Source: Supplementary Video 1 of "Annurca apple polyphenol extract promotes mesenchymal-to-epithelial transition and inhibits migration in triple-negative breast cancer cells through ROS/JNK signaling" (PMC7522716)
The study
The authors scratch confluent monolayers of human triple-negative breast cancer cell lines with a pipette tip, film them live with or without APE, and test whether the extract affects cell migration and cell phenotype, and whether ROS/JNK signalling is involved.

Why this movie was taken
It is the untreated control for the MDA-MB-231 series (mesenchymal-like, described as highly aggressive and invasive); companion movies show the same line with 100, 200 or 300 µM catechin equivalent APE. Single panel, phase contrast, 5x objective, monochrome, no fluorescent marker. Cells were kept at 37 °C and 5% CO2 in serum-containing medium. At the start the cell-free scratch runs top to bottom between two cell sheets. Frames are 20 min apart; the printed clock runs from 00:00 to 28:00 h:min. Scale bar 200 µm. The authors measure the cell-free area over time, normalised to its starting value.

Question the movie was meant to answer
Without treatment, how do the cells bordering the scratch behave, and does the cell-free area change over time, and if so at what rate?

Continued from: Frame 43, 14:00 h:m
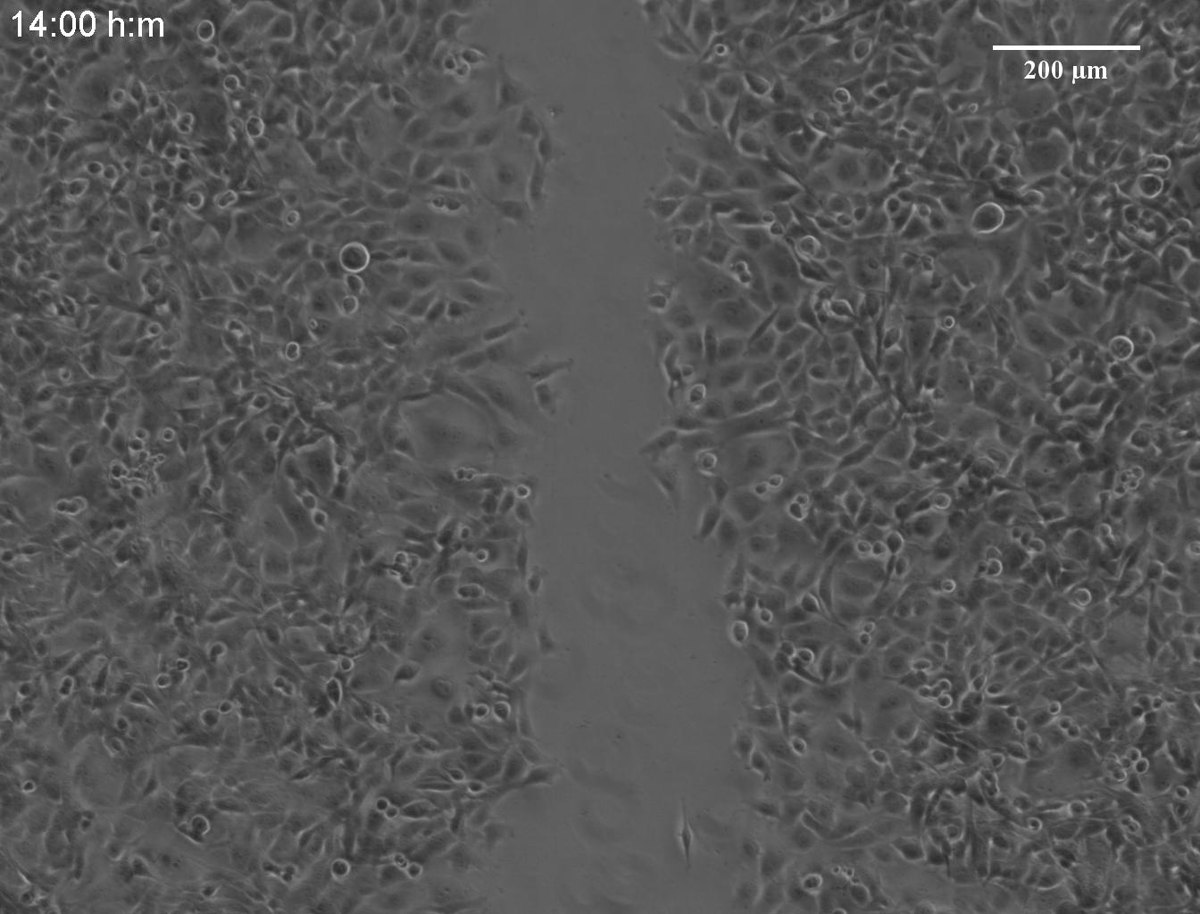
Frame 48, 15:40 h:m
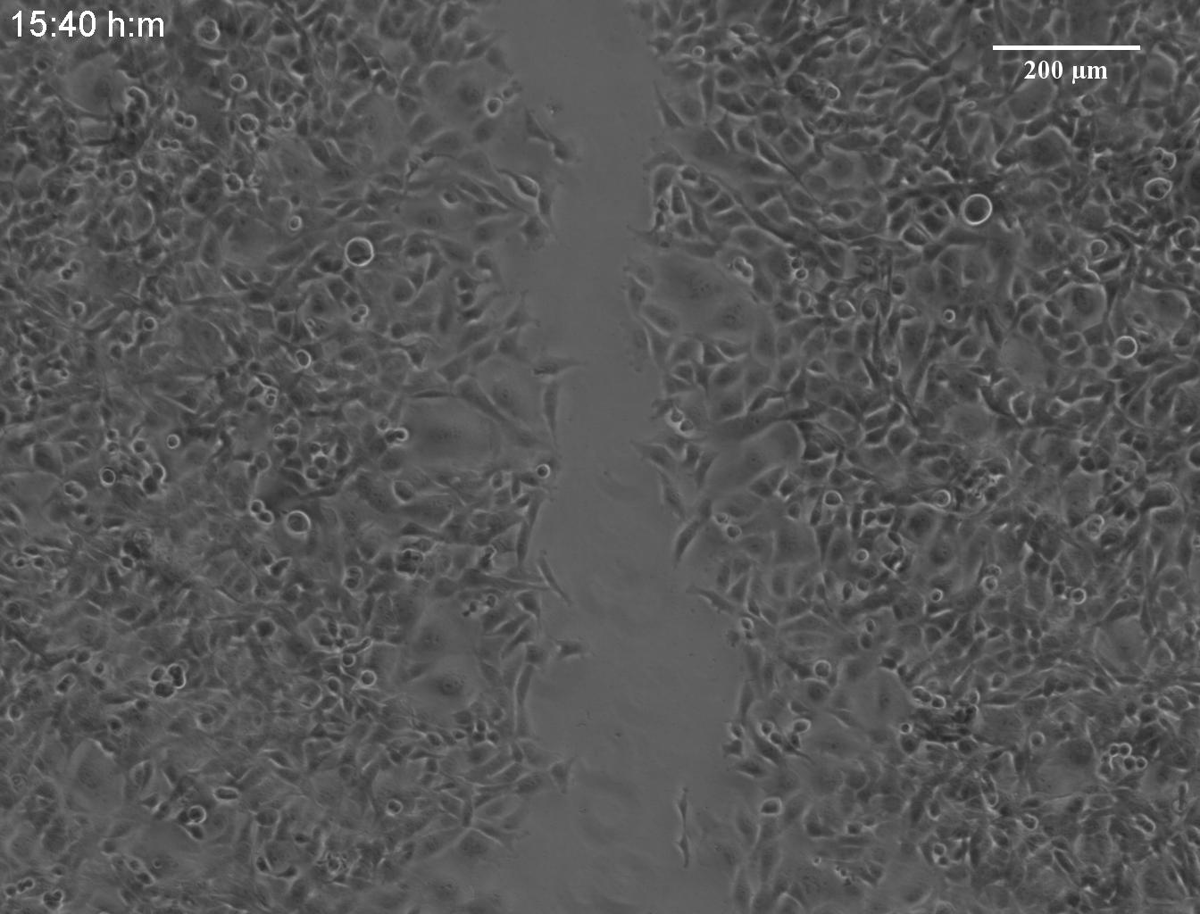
Both sheets keep crawling inward, and proliferation is now clear inside the gap itself. The isolated spindle-shaped cell pulls into a phase-bright ball by 14:40, becomes a doublet by 15:00, then respreads as two slender cells lying nearly end to end. This sequence strongly supports mitosis in a viable cell, with serum probably supporting it without dense neighbours. The daughters regain adhesion within about 40 minutes, adding cells but little covered area so far. Two border cells on the nearer front do the same: one, round at 14:00, is paired by 14:40, and another rounds up at 14:40 and is respreading by 15:20.

Closure still comes mainly from migration. Many stretches of front gain 10–40 µm in 1 h 40 min, while others barely move, and the narrowest gap is down to about 85 µm. Elongated border cells now stand ahead of one sheet in the wider part, while broad cells stay contiguous opposite.

Deeper in a sheet, another cell rounds up at about the same time, then splits into adjacent small bodies that respread, probably another division. Nearby, a rounded cell breaks into a cluster of small bodies, more like blebbing death. Both very large rounded cells remain undivided, the older one after more than 8 h.

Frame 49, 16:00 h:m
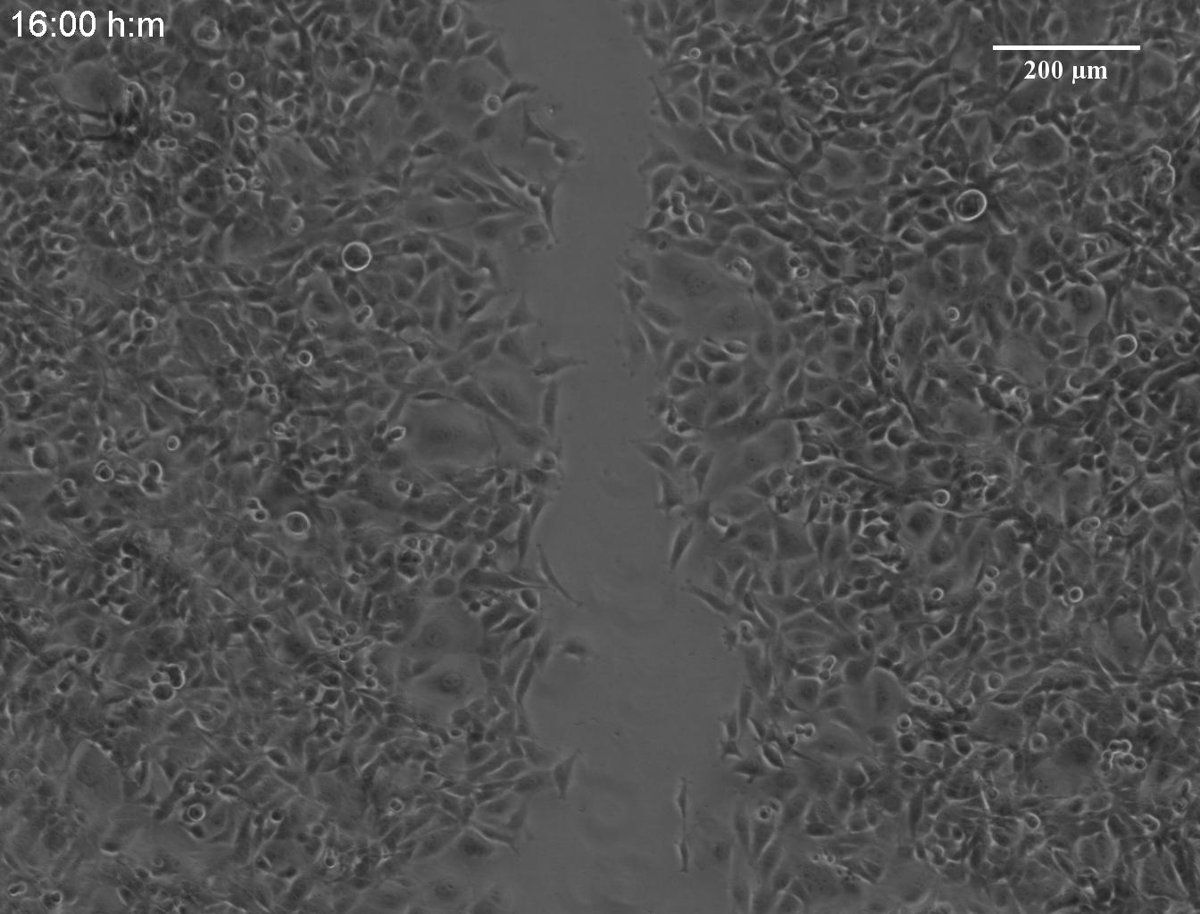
The main change is that the new daughter cells in the gap begin to crawl apart. Their bodies go from roughly 50 to 80 µm apart in 20 minutes, each heading along the gap in opposite directions, with a thin strand still between them. That strand is probably a stretched intercellular bridge or overlapping processes, so final separation is not established. The daughters have regained traction, but like their mother they show no bias toward either sheet.

The sheets themselves move little: most edges shift by under 10 µm, within the usual stop-and-go of protrusion. A few border cells reach about 15–20 µm farther, and the narrowest gap is now around 70 µm. Closure is therefore continuing, though 20 minutes is too short to judge a rate.

One of the two very large rounded cells turns slightly oval while the other stays circular. No furrow is visible, so this could be early division, cortical contraction or squeezing by neighbours.

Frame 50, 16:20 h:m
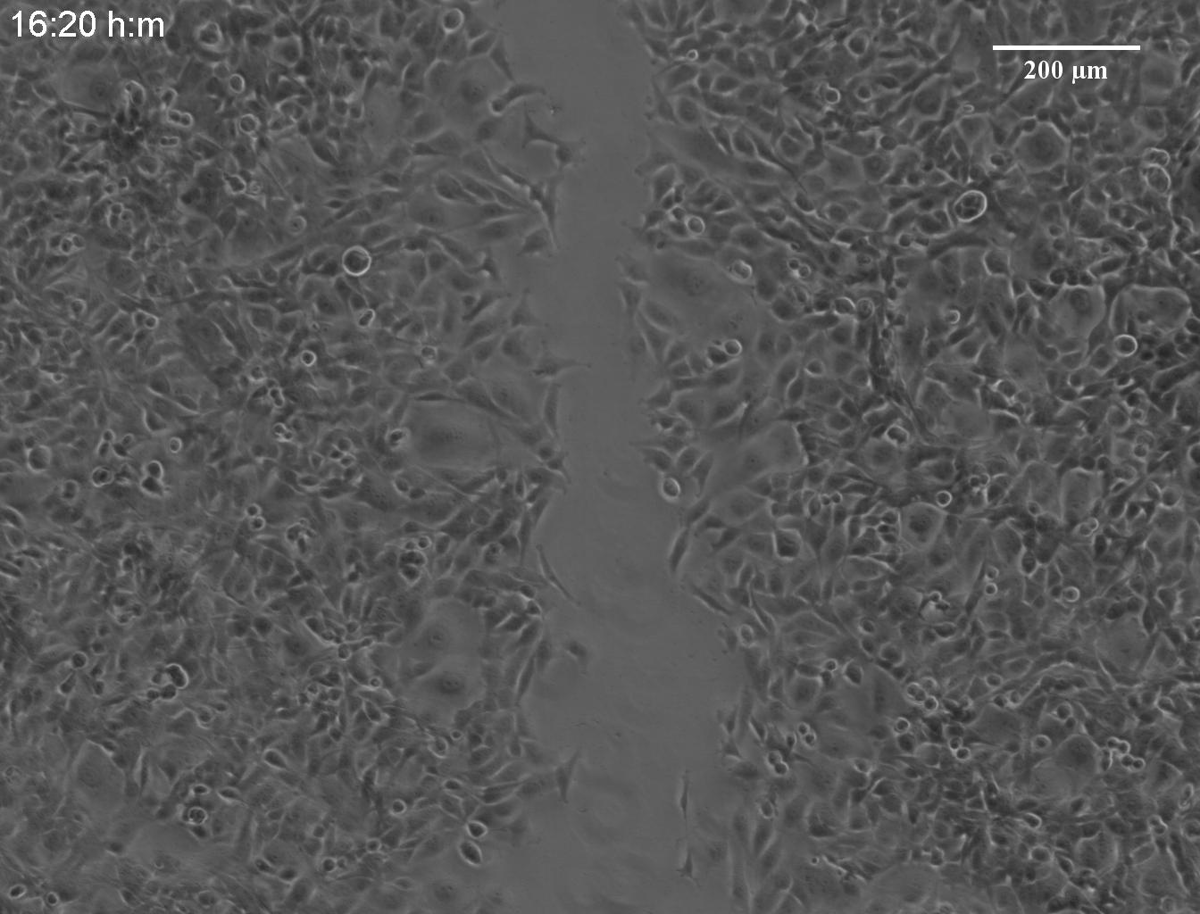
Division rather than crawling is the more visible activity here: the fronts shift mostly within protrusion noise, and the narrowest gap is still roughly 60–70 µm. At the edge of the sheet with the large bulge, a tapered border cell pulls in and becomes a phase-bright ball within these 20 minutes. Mitotic entry is likely, with actomyosin tension and loss of adhesion rounding the cell, but retraction or death is not excluded. Deeper in the same sheet, several paired bright bodies appear where flatter cells lay, probably recent divisions; a slight focus change makes individual cases uncertain. In the opposite sheet, a rounded cell near the front becomes elongated, probably respreading.

The daughters in the gap continue to separate, their bodies now about 95 µm apart. The strand between them is hard to follow, so abscission remains unproven; the trailing contact may simply be thinning. The very large rounded cell that had turned oval is still oval without a furrow, and the other stays circular, so neither has divided.

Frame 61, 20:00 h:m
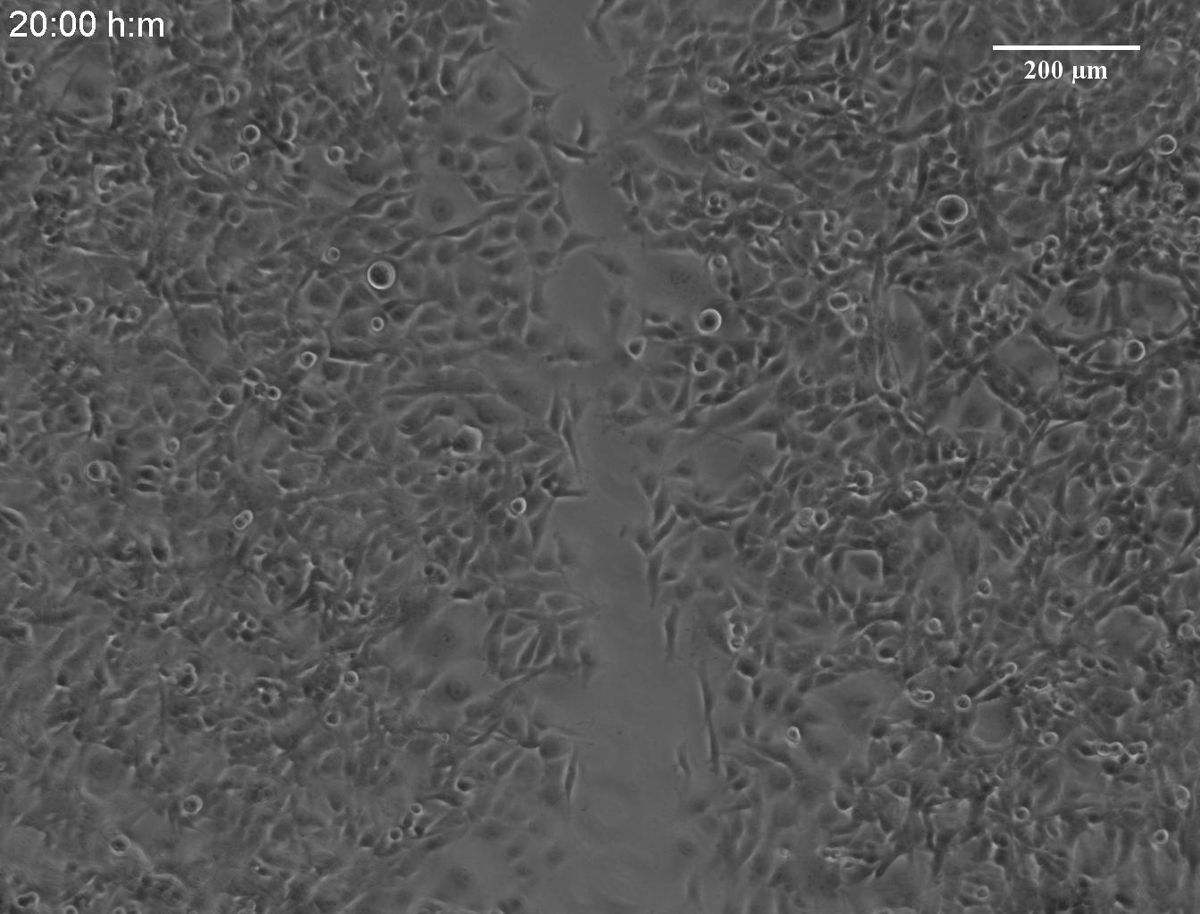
The two sheets have begun to meet, so closure is shifting from a continuous front to local joining. In the narrower half of the gap, border cells from opposite sides touch or nearly touch at several points, leaving cell-free pockets between them. In other cell types such contacts suppress protrusion at the meeting face; whether that happens here is not yet visible. The wider stretch remains open, but it shrinks from about 240 to 160 µm, near 11 µm/h per side, so migration has barely slowed where free space remains.

One sheet is closing around the daughters of the gap cell, which are now hard to tell from slender front cells.

The oval giant cell becomes round again without splitting, which argues against the early division suggested earlier. The other giant also remains undivided, nearly 13 h after rounding, so arrest or death is likely. A large flat cell in that sheet contracts from 19:20 and is compact by 20:00, probably rounding up or retracting.

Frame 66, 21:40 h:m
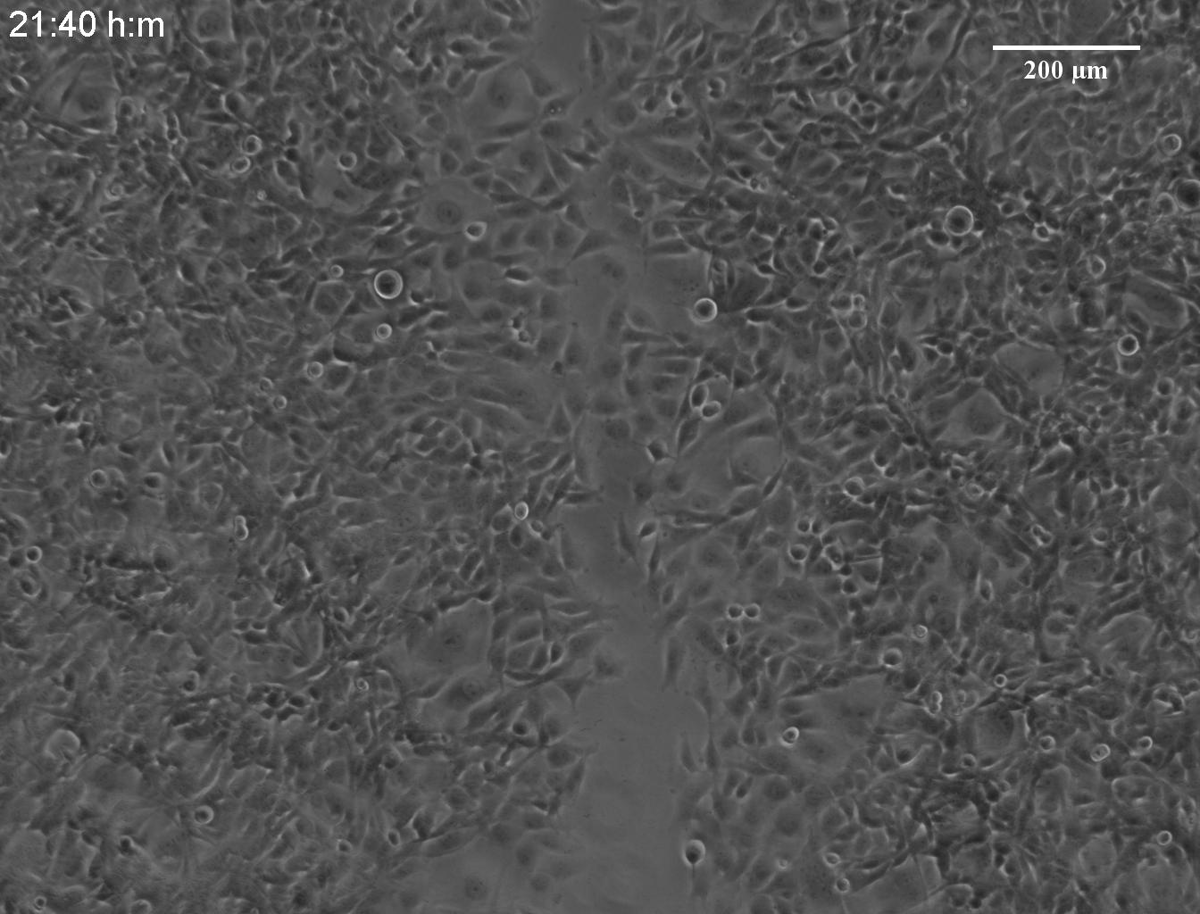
The two sheets are turning contacts into lasting joins. In the narrower half of the gap, cells spread through the earlier touching points and shrink the cell-free pockets between them, without visibly recoiling. Contact inhibition could still be suppressing protrusion there, but this resolution cannot show it. Where the gap is widest, it narrows from about 160 to 135–140 µm, roughly 6–8 µm/h per side. That is slower than before, though the interval is short and individual tips pause; the fronts may also be losing border cells to rounding, as one does in the last 20 minutes.

The large flat cell drawing in at 20:00 is round at 20:20, gives way to several smaller bodies by 20:40, and is then replaced by spread cells. Division, possibly multipolar, fits better than death, but daughters cannot be traced. New phase-bright doublets behind the opposite front suggest more divisions. Both long-rounded giants remain undivided, the older now beyond 14 h, strengthening the case for arrest or death.

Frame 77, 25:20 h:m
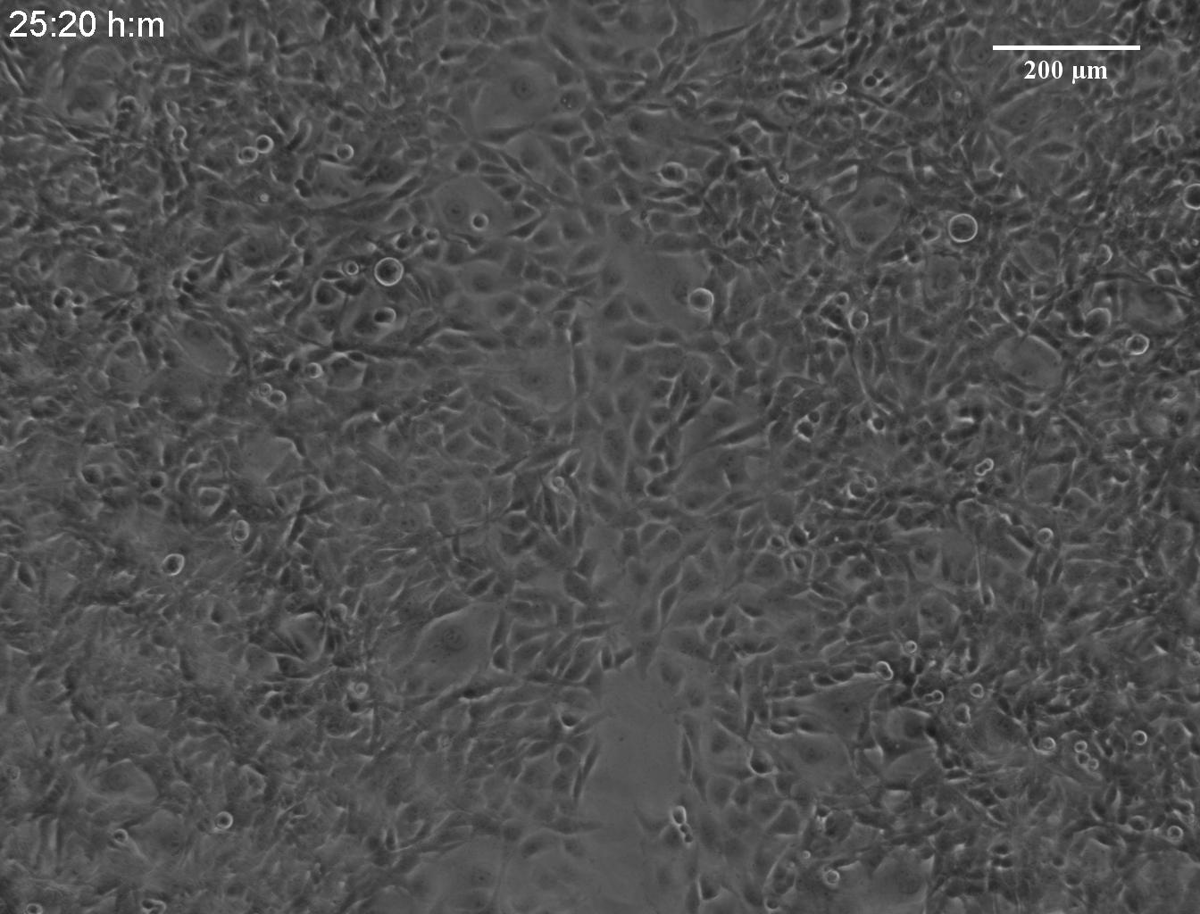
The two sheets have now sealed the narrower half of the gap into a nearly continuous cell layer. Spreading cells from both sides have replaced most pockets, and opposing cells bridge the upper end of the remaining opening. Cells along this seam stay packed together without obvious recoil, so contact probably halts them rather than driving them apart.

The remaining stretch closes slowly: its broad part narrows from about 135 to 110–120 µm, roughly 3–4 µm/h per side, although opposing protrusions come closer nearby. This supports the earlier hint of slowing. Border cells there may be less polarised, and some are dividing: the cell rounding at 21:40 is a doublet by 22:20 and then respreads, another doublet forms at the opposite margin by 24:00, and a third border cell rounds at 24:40 and is paired by 25:20.

One rounded cell beside the seam stays single throughout, so brightness alone does not mean mitosis. Both giants remain undivided, the older after 18 h. Another large flat cell shrinks around 24:00 and is replaced by crowded neighbours, fate unclear.

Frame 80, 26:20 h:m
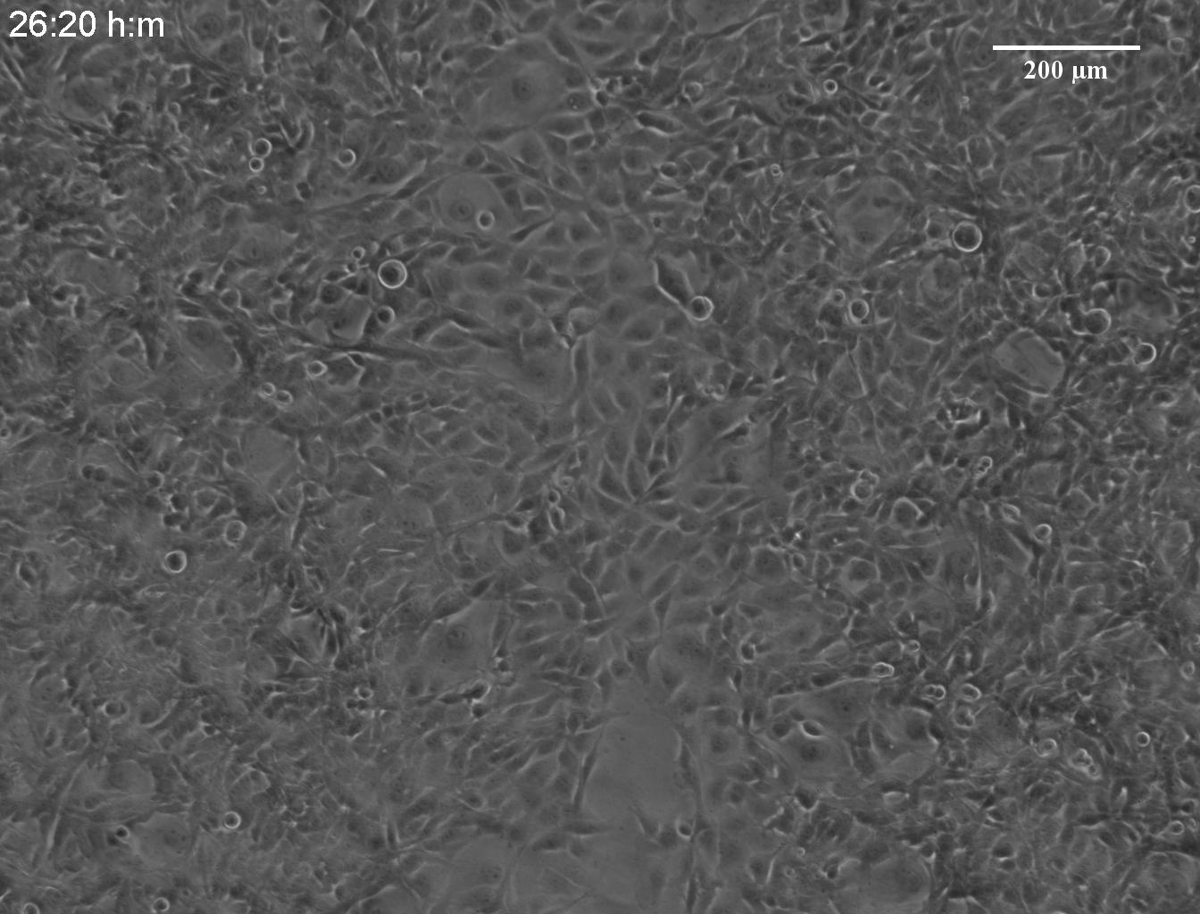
The two sheets are now closing the gap mainly from its joined end. Cells there spread into the upper tip of the opening and shorten it by a few tens of micrometres, whereas the side margins barely narrow the broad part, still about 110–115 µm wide. Wedged between both fronts, cells at the junction probably gain space from either side, although one hour is too short to set a rate. Lower down, opposing protrusions still come close without a secure bridge.

Along the sealed seam, a broad, thin cell pulls into a dark, angular body in the last 20 minutes, beside the rounded cell that remains single. Mitotic entry or contractile retraction would fit. At the open margin, the border cell that was paired at 25:20 loses its doublet shape and a spread cell lies beside the remaining bright body, so at least one daughter is probably respreading.

Deeper in that sheet, a large cell's rounded outline gives way to irregular bright lobes, more like blebbing death than division. Both giants remain round and undivided, the older after 19 h.

